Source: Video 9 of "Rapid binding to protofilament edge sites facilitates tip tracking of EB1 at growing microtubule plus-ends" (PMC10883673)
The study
The authors ask how EB1, a protein that binds microtubules and is known to associate with their growing plus-ends, gets to those ends. They combine computer simulations, assays with purified proteins, and live cells. In some experiments they use DARPin, a synthetic protein that binds exposed tubulin sites partly overlapping the EB1 binding site.

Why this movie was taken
It is the control for the live-cell experiment, showing cells not transfected with the DARPin plasmid; a companion movie shows transfected cells. The cells are LLC-Pk1 (pig kidney epithelial line) overexpressing EB1-GFP. Green is EB1-GFP; microtubules are not separately labelled. Single panel, a small cropped field of 100 by 100 pixels (about 16 µm across at 0.16 µm per pixel), taken by laser scanning confocal with a 100x oil objective. The printed clock runs from 0 to 170 sec, so distinct frames are about 2 s apart (estimated). Scale bar 5 µm.

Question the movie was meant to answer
Without DARPin, how is EB1-GFP distributed in the cell, and how does its signal behave over time?

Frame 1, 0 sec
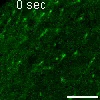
In this pig kidney epithelial cell, EB1-GFP is split between a dilute cytoplasmic pool and short patches that are probably the growing ends of microtubules. Microtubules lengthen as GTP-tubulin joins their plus-ends, and the GTP is hydrolysed soon afterwards. From other work, EB1 binds between protofilaments, at the corner of four tubulin dimers, and favours the young lattice over the older GDP lattice. Individual EB1 molecules exchange rapidly, so a moving comet is a zone of binding sites renewed at the front and lost behind, not a fixed cargo of protein. How EB1 reaches those sites is the study's question: directly from solution, by diffusing along the lattice, or through partly exposed sites at a ragged tip. DARPin, which can occupy exposed tubulin sites, probes this elsewhere; this cell has none.

At 0 sec the EB1-GFP is already concentrated into many separate dots and streaks, the longest about 2 µm, above a diffuse haze of presumably unbound protein. Most streaks share one oblique axis, suggesting a roughly parallel microtubule array, and several are brighter at the same end, hinting at a common growth direction. Few long continuous filaments stand out, so lattice binding looks weak despite overexpression. Only later frames can show whether these patches advance.

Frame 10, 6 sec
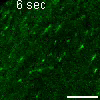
The brighter-end polarity hinted at earlier now has movement behind it: several EB1-GFP patches advance along their own axes, bright end leading, as expected of comets on growing plus-ends. The clearest, right of centre, covers about 1.4 µm in 6 s (roughly 0.2 µm/s), while several others manage only 0.1–0.15 µm/s. Most head the same way, toward the upper right, so this region's microtubules are probably largely co-oriented. Keeping their compact shape while moving fits EB1 binding to newly added lattice and leaving as it ages.

Ends also behave individually. One comet on the right brightens by 2–4 s and then shortens with little net advance; a central streak breaks into weaker spots without progressing, possibly because growth stalled, though a microtubule leaving the thin confocal section would look similar. By 6 s a faint beaded line almost 4 µm long stands out below centre. It may be EB1 weakly decorating older lattice, or several ends lying in a row.

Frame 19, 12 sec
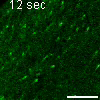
Individual microtubule ends are gaining and losing their EB1 zones on separate schedules, so the population keeps turning over while the cell as a whole looks much the same. The fast comet noted earlier slows to about 0.1 µm/s, thins to a faint streak by 10 s and is gone by 12 s. The long upper-central streak dims almost in place. Both losses fit growth slowing or stopping: without new lattice at the front, the remaining EB1 sites decay as GTP is hydrolysed. Shrinkage itself cannot be seen without a microtubule label, and departure from the focal plane remains possible.

Elsewhere growth continues. A lower-left comet advances steadily at about 0.15 µm/s, and a neighbour, first clear at 8 s, moves at roughly 0.2 µm/s, again toward the upper right.

The beaded line has dissolved, leaving one compact patch near its far end. That weakens the idea of lasting lattice decoration, favouring a short-lived alignment of ends or transient binding.

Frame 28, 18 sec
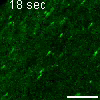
Growth at individual ends is now intermittent, and EB1-GFP appears to follow it. One lower-left comet that had been advancing dims and barely moves by 14 s, then brightens, advances and by 18 s lines up with a second patch into a streak about 1.6 µm long, probably two ends in file. Another, above centre, hardly moves until 14 s, then sharpens as it resumes at about 0.15–0.2 µm/s. This fits new lattice replenishing EB1 sites when growth restarts, although small focus shifts could also change brightness.

The central streak proves to hold two EB1 zones, distinct at 14–16 s. The leading one is gone by 18 s, while the rear one averages about 0.14 µm/s and becomes a compact, bright patch, so these were probably two neighbouring ends with different fates. A comet at upper right advances at a similar pace without a clear pause, and both still head toward the upper right.

Losses differ in speed. The second lower-left comet fades in place over 4–6 s, while a patch left of centre vanishes within 2 s, perhaps through catastrophe (a switch to shrinkage) or departure from the focal plane. New patches near the top keep the population replenished.

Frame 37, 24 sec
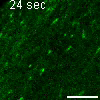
Growth directions are more mixed than earlier notes implied: on the right, a faint EB1-GFP patch sharpens by 20 s into a streak that moves downward at roughly 0.17 µm/s, bright end leading. At least one microtubule therefore crosses the mainly upper-right-growing array, so the array is only largely co-oriented.

Other EB1 zones build up as their ends advance. A new spot right of centre lengthens into a streak while moving at about 0.15–0.2 µm/s, and a comet above centre brightens and stretches to about 1.4 µm. Growing ends probably lengthen their zones when new lattice is added faster than older sites are lost.

The lower-left double streak shortens from behind into one bright spot while its front barely advances; probably the trailing end caught up as the leading zone faded. The central comet stalls and dims, then recovers almost in place, while the previously restarted comet above it disappears by 22 s. Pausing, catastrophe or focus could explain these changes.

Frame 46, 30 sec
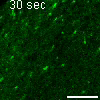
Brightness and growth rate do not match in two of these comets, so brightness alone is an unsafe guide to how fast one end is growing. The central comet, stalled at 24 s, advances again at about 0.15 µm/s yet becomes thinner and dimmer, while the brightest lower-left comet manages only about 0.1 µm/s. From other work on this cell line, EB1-GFP comet length does rise with growth rate (PMC13322201), so these may be exceptions to a general trend. The bright comet also swings to a flatter angle, perhaps because its microtubule bends or a second end overlaps it; a slight change in focus could explain the dimming of the central one.

The downward comet keeps its direction at about 0.17 µm/s, confirming a crossing microtubule. At the left edge of the array, two comets run steadily toward the upper right at 0.2 µm/s or slightly faster, one brightening as it goes.

The right-of-centre streak advances until 26 s and is lost by 28 s, and a lower-left spot fades nearly in place by 30 s. New patches appear by 26 s below and right of centre, perhaps rescued ends or ends entering focus.

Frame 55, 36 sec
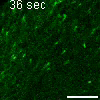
The bright comet from 30 s, now just below centre, resolves from 32 s into two EB1-GFP spots that remain distinct at 36 s. That favours two overlapping ends over a bent microtubule as the cause of its earlier flattened angle, and its brightness may also have been a sum.

Other zones advance unevenly. The faint new patch right of centre brightens and shifts about 0.9 µm upper-right between 32 and 34 s, then nearly stops. The patch below it shifts about 0.8 µm between 30 and 32 s, then stays put, spreading and dimming, as expected if ageing EB1 sites are no longer replenished. Each shift implies 0.4–0.5 µm/s, about twice the fastest steady pace here. A brief growth burst is possible, but a faint zone whose brightest point moves from its rear to its front, or a second end taking over, could look the same. The central comet brightens, fades and brightens again while averaging about 0.14 µm/s, so dimming alone does not mark the end of growth; focus shifts could contribute. The downward comet barely moves until 32 s and then resumes, averaging about 0.09 µm/s.

A compact spot upper-right of centre vanishes by 32 s and another brightens near the lower right at 36 s, so individual zones keep appearing and fading.

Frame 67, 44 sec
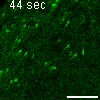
Pausing looks reversible at these microtubule ends. The EB1-GFP patch below and right of centre, which had spread and dimmed by 36 s, moves off again at about 0.23 µm/s and by 44 s is a bright-fronted comet with a thin tail. My earlier reading of it as a fading, unreplenished zone therefore probably described a pause, although a second spot beside it from 40 s could mean another end took over.

The comet above it creeps until 40 s, then reaches roughly 0.2 µm/s and lengthens its streak, as expected when lattice is added faster than EB1 sites age. The downward comet dims at 38 s, then recovers and advances. In contrast, the central comet slows and fades almost in place by 44 s.

A new end toward the upper right, clear from 38 s, grows at about 0.17 µm/s. The lower-right spot disappears by 40 s without forming a track, so it may have been brief binding or an end crossing the focal plane.

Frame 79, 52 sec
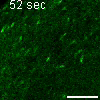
Two microtubule ends that first appeared merged are now growing apart, supporting the earlier two-end reading. Just below centre, one EB1-GFP zone runs almost sideways at about 0.16 µm/s while its neighbour creeps upper-right at about 0.1 µm/s, widening their gap from roughly 1.5 to 2.5 µm by 52 s.

The central end also resumes: its patch barely moves until 46 s, then sharpens and advances at about 0.2 µm/s, so the fading I noted at 44 s was a pause rather than growth ending. The downward comet stalls as a thin streak until 48 s, then advances with a bright front, as expected if new lattice restores EB1 sites. Meanwhile the comet that had reached 0.23 µm/s slows to about 0.1 µm/s and breaks into dim patches.

Nearly all separate comets dim together at 46 s, then many recover. Independent ends would hardly do this in step, so a brief focus shift probably contributes.

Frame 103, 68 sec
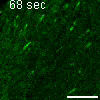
Neighbouring microtubule ends switch between growth and pause independently, so growth is probably controlled at each end rather than by a cell-wide change. Of the two ends that separated earlier, the slow one creeps and dims until 56 s, then runs toward the upper right at about 0.24 µm/s before thinning to a faint line by 68 s. Its sideways neighbour averages only about 0.1 µm/s, nearly disappearing at 60 s and brightening again at 64 s farther along, so its dim spell need not have been a stop. The downward comet moves at about 0.19 µm/s until 60 s, then stalls and fades in place, as expected if EB1 sites age without replacement, though loss of focus remains possible.

EB1 zones also lengthen on advancing ends. The comet right of centre that was creeping at 44 s is now the faint patch on the right; it becomes a compact spot and, by 64 s, a streak about 1.5 µm long, averaging 0.19 µm/s. The streak thins by 68 s, but a spot persists at its front, so this one end has kept one continuous path since about 32 s. Another end enters from the lower edge and forms a streak at similar speed. The older central comet is lost from view by about 60 s, while the co-oriented array persists.

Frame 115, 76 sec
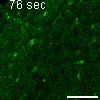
Single microtubule ends resume growth after dim phases, while others converge or drop out. On the right, a faint EB1-GFP patch, probably the sideways-growing end followed earlier, runs at about 0.2 µm/s and becomes a bright-fronted comet with a tail by 76 s, as expected if quick lattice addition restores EB1 sites. Just below it, a spot creeps downward at roughly 0.08 µm/s and lengthens into a streak. It may be the stalled downward comet restarting, which would make its fading at 68 s another pause.

Left of centre, the long streak's front averages only about 0.1 µm/s while its tail catches up, so its zone shortens, as expected when loss outpaces renewal. From 74 s it looks forked because a spot beside it advances alongside; two converging ends explain this better than a branch.

The faint central line is gone by 70 s and the lower-edge streak nearly fades by 76 s. Meanwhile, a new left-side comet moves upper-right at about 0.16 µm/s, continuing the turnover.

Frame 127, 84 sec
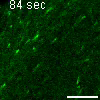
Opposing microtubule ends now approach each other on the right. The downward comet restarts at about 0.12 µm/s and lengthens, while EB1-GFP spots appear at the lower edge by 78 s and at least one seems to move up toward it. This suggests locally antiparallel microtubules, although spots this close together cannot be matched securely.

Elsewhere, ends keep to the dominant direction. Left of centre, the fork closes into one bright zone by 78 s and advances at about 0.14 µm/s, fitting overlapping ends better than a branch. Another comet follows about 1.4 µm behind at similar speed, perhaps on a neighbouring microtubule in the same bundle. A central spot barely moves until 80 s, then runs at about 0.18 µm/s and gains a tail, as expected when growth resumes and renews EB1 sites. The upper-right comet also stretches as it advances at 0.16 µm/s.

The sideways comet slows to about 0.1 µm/s and dims, and a lower spot fades in place by 82 s, while a new end at the left edge grows at 0.2 µm/s.

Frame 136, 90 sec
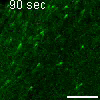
Opposing microtubule ends on the right now seem to pass each other rather than stop on contact. The downward EB1-GFP zone creeps on at about 0.1 µm/s, while a spot just below it slips alongside by 88 s and moves up to the right. That strengthens the case for locally antiparallel neighbours, though identities remain uncertain where the spots nearly touch.

Left of centre, the brightest comet advances at about 0.16 µm/s and trails a longer, thinner streak until 88 s. A second spot approaches its tip, and by 90 s the two form a hook, probably ends converging rather than a bend. The comet to its lower left keeps about 0.18 µm/s. A new central end, first clear at 86 s, grows at roughly 0.17 µm/s and gains a tail, while the sideways comet is lost by 88 s.

At 90 s several left-side zones dim as compact spots brighten toward the upper right; a slight focus change could explain this better than coordinated growth.

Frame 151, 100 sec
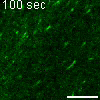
On the right, one growing end extends its EB1-GFP zone more than almost any other so far. A faint spot right of centre becomes a compact patch and advances at about 0.19 µm/s. At 96 s a second spot sits behind it, and by 100 s both form a slightly curved streak about 2 µm long. Its front moves on while its rear stays nearly fixed. Lattice may be added faster than EB1 sites are lost, or a second end may follow in the same bundle; the two spots favour the latter.

At the lower right, the downward comet continues at about 0.12 µm/s while its upward neighbour creeps away, widening their gap from roughly 1 to 2.6 µm. That supports antiparallel ends passing each other.

Left of centre, the hook condenses into one bright comet moving at 0.14 µm/s, consistent with ends converging. A right-hand spot barely moves until 96 s, then advances and elongates, while a central-lower comet fades in place by 94 s. The crowded spots on the left change too quickly to match securely.

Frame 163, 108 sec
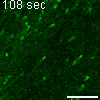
The long curved EB1-GFP streak right of centre now looks more like two microtubule ends growing in file than one greatly lengthened zone. It resolves into two spots by 102 s; both advance toward the upper right, and their gap widens from about 0.9 to 1.4 µm as the leader moves at roughly 0.16 µm/s.

A new end near the centre, first clear at 102 s, grows at about 0.18 µm/s and trails a faint line several micrometres long by 108 s. That could be weak EB1 binding along older lattice, or a second dim microtubule alongside. Below it, another comet advances until 104 s, then slows and shrinks to a spot, as expected when site loss overtakes renewal.

At the lower right, the downward comet reaches the field edge by 104 s. Two spots behind it both creep upper-right at about 0.1 µm/s, again consistent with antiparallel neighbours. The bright comet that formed from the hook, now above centre, dims by 106 s and brightens by 108 s while creeping on at about 0.1 µm/s, so its dimming did not mark a stop. A right-hand comet is lost by 104 s.

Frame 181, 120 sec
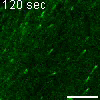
At the lower right, three microtubule ends now grow the same way, spaced roughly one behind another. The leading EB1-GFP comet moves at about 0.19 µm/s and the second at 0.12 µm/s, opening their gap from roughly 1.5 to 2.2 µm, while a third appears by 114 s and advances at about 0.2 µm/s. Ends sharing nearly one path still grow at different rates, so they are probably separate, bundled microtubules.

The central comet fades by 112–114 s, then reappears slightly ahead and runs at about 0.2 µm/s. The in-file pair also dims, but only one comet emerges; the follower may have taken over. A focus shift may contribute, although the lower-right comets stay visible.

The shrinking zone I described below centre at 108 s was not the end of growth: it averages about 0.15 µm/s and regains a bright front. The long line behind the central comet disappears, arguing against lasting lattice decoration.

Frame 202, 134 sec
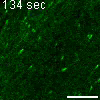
At the lower right, the file of growing microtubule ends now moves at a nearly shared pace. As the leading EB1-GFP comet leaves the field, the second and third both average about 0.17 µm/s, faster than the 0.12 µm/s I gave the second earlier, and a new end appears behind them by 128 s at roughly 0.1 µm/s. Rates along one path therefore vary with time as well as between ends.

On the right, one end runs at about 0.23 µm/s until 126 s and approaches a nearly stationary spot; by 134 s they form a small V, more likely two ends meeting at an angle than a split zone. The below-centre zone shows two spots at 128 s, then one broad patch, again suggesting overlap.

The central comet fades to a faint, slow spot, as expected if EB1 sites age without replacement. Two left-side comets nearly disappear around 128 s and are back by 130 s close to where they faded, then advance. Comets across the field are also unusually faint at 128 s, so a brief focus shift is at least as likely as two simultaneous pauses. The row of spots that sharpens together at upper left by 134 s probably owes something to focus too.

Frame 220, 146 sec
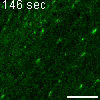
Two neighbouring microtubule ends slow and lose EB1-GFP while ends close by carry on, so a focus shift alone is a poor explanation, although comets in general are dimmest around 138–144 s and focus may add to the loss. The broad patch below centre advances at about 0.23 µm/s until 138 s, then slows, spreads into a faint smear and has nearly vanished by 146 s, as expected when ageing EB1 sites go unreplaced for several seconds. The end just above it runs at about 0.18 µm/s, then dims by 140 s, leaving only a faint, almost stationary spot. Catastrophe is possible, but a fading comet cannot reveal shrinkage.

Meanwhile an end to their right, present since about 128 s as a nearly still spot, starts to advance around 138 s at roughly 0.12 µm/s and becomes a streak, which looks like growth starting from a pause. The V condenses into one bright zone moving at about 0.09 µm/s, strengthening the converging-ends reading. Left of centre, a comet dims at 136–138 s, then recovers, averaging 0.13 µm/s.

At the lower right, two ends in file again share a pace, now about 0.12–0.13 µm/s, slower than before. An upper-left-of-centre end reaches roughly 0.2 µm/s from 142 s, keeping the population active.

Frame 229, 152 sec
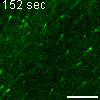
Two microtubule ends I described at 146 s as having stopped growing now appear to restart, so their EB1-GFP loss more likely marked pauses than catastrophe. Below centre, the faint smear gathers from 148 s into a compact patch and then a streak, averaging about 0.1 µm/s. The spot above it barely moves until 148 s, flares into a short comet slightly ahead at 150 s, then dims. This fits brief bursts of lattice addition restoring EB1 sites, although new ends entering focus could look similar.

The streak to their right broadens and dims while advancing, then regains a bright front and tail by 152 s, averaging roughly 0.23 µm/s. At the lower left, another end grows at about 0.2 µm/s and lengthens its zone. Three lower-right ends keep sharing a slower pace, 0.10–0.13 µm/s, as they dim.

The comet left of centre fades by 150 s and is lost by 152 s. The bright zone formed from the V reaches the field edge by 150 s, so its later dimming is probably exit.

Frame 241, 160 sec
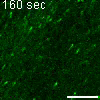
The two microtubule ends that seemed to restart by 152 s are now clearly growing, which strengthens the view that their earlier EB1-GFP loss marked pauses. The upper one barely moves until 154 s, then advances and by 160 s is a thin, bright-fronted streak, averaging about 0.16 µm/s. The lower one runs at about 0.15 µm/s and brightens at 156 s, but spreads into a faint line by 160 s. Their faster neighbour does the reverse: it keeps nearly 0.2 µm/s until 156 s, then almost stops, and its long zone dwindles to a faint spot, as expected when EB1 sites age without replacement.

Another end below centre nearly disappears at 156–158 s, then brightens farther along its path. At the lower left, one end slows from roughly 0.28 to 0.09 µm/s. A new end right of centre becomes a short streak from 156 s, while a lower-right comet stalls and fades. The crowded upper-left spots dim at 154 s, when most comets across the field dim together, and partly return, so focus probably contributes there.

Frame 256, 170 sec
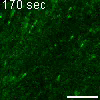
By the end of the movie, microtubule growth in this control cell is still intermittent, and EB1-GFP still concentrates at transient, moving zones above a diffuse pool. At the lower left, one end averages about 0.21 µm/s and gains a bright front and tail, while its neighbour runs at about 0.13 µm/s and spreads into a dim patch, probably as EB1 sites age without enough replacement. The comet below centre is missing at 166 s and reappears at 168 s about 0.7 µm ahead. That is as far as steady growth would carry it, so brief loss from focus or low EB1 signal fits better than a pause. A comet left of centre, unseen since about 152 s, is back by 162 s almost where it faded and then creeps on, more like a true pause, if it is the same end.

The upper-left comet resolves into two spots by 164 s and three by 170 s, about 1 µm apart. Its leader averages 0.14 µm/s, so ends growing in file are likelier than one lengthened zone.

A bright lower-right spot, partly hidden by the scale bar, barely moves until 164 s, then becomes a V by 168 s and blurs. It may be a slow or overlapping pair of ends, but too little of it shows to judge. No stable lattice decoration appears, but 2 s sampling cannot reveal how EB1 molecules arrive.

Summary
Microtubules in this kidney epithelial cell grow by adding GTP-tubulin at their plus-ends. From other work, EB1 prefers this young lattice and exchanges rapidly, so each comet is a binding zone renewed in front and lost behind. At 0 sec, EB1-GFP already forms dots and streaks up to about 2 µm long above a diffuse, presumably mostly unbound pool. By 6 sec many advance bright end first, and over the movie nearly all moving comets head toward the upper right, showing a largely co-oriented array; a downward comet from 20 sec is a clear exception. Short runs reach 0.2–0.25 µm/s, but slow spells bring long-run averages to about 0.1–0.15 µm/s. Growth is persistent: several ends can be followed along one path for 40 sec or more, over 5–7 µm (32–80, 40–84, 90–140 sec), although their comets dim, stall and brighten on the way. From 108 to 152 sec, several lower-right ends follow one another along nearly one path. Comets keep appearing and fading to 170 sec; their contrast sags, most around 128–144 sec, and then recovers, probably through focus. Pausing, shrinkage and focus loss cannot be fully separated because microtubules are unlabelled.

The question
Without DARPin, EB1-GFP concentrates in short, moving comets at what are almost certainly growing plus-ends, above a diffuse cytoplasmic pool. Its signal advances, lengthens or shortens, fades and reappears, mostly on each end's own schedule. The movie answers this descriptive question clearly: 0 sec shows the distribution, 0–6 sec the movement, 12–18 and 146–160 sec the loss and recovery, and 170 sec its persistence. Some dimming is shared: at 46, 74 and 154 sec most comets fade together, as a focus shift would make them. Long faint lines at 6 and 108 sec soon disappear, so stable lattice decoration is not evident, though weak binding could hide in the haze. How EB1 reaches the ends, and what DARPin changes, remain unanswered here; the latter needs the companion movie.

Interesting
1. Ends seem to pause and restart without losing their track (36–52, 146–160 sec), and they resume at or just ahead of where they faded. That argues against long shrinkage, though brief shrinkage and rescue could be missed. Some gaps are bridged at the usual pace (58–62, 164–168 sec), so a comet can probably dim while its end keeps growing. Confidence in continuous paths is good; in true pauses it is moderate, because focus changes or a second end could mimic them. Labelled tubulin imaged rapidly in thin z-stacks would test it.

2. Ends grow in file at the lower right (108–152 sec), while opposing ends seem to pass nearby (84–100 sec). Mostly parallel bundles with some antiparallel neighbours could explain both. I am fairly confident of the shared path, less so of bundling or crosslinking. Super-resolution or electron microscopy, then depletion of candidate crosslinkers, would test this.

3. EB1 brightness and speed are only loosely linked. Brighter comets tend weakly to move faster here, and in this cell line comet length is known to rise with growth rate (PMC13322201), yet at 30 sec a thin, dim comet outruns a brighter one. Tip structure or GTP-hydrolysis timing may vary between ends, but overlap and focus make this tentative. Calibrated intensities on isolated, tubulin-labelled ends would test it.

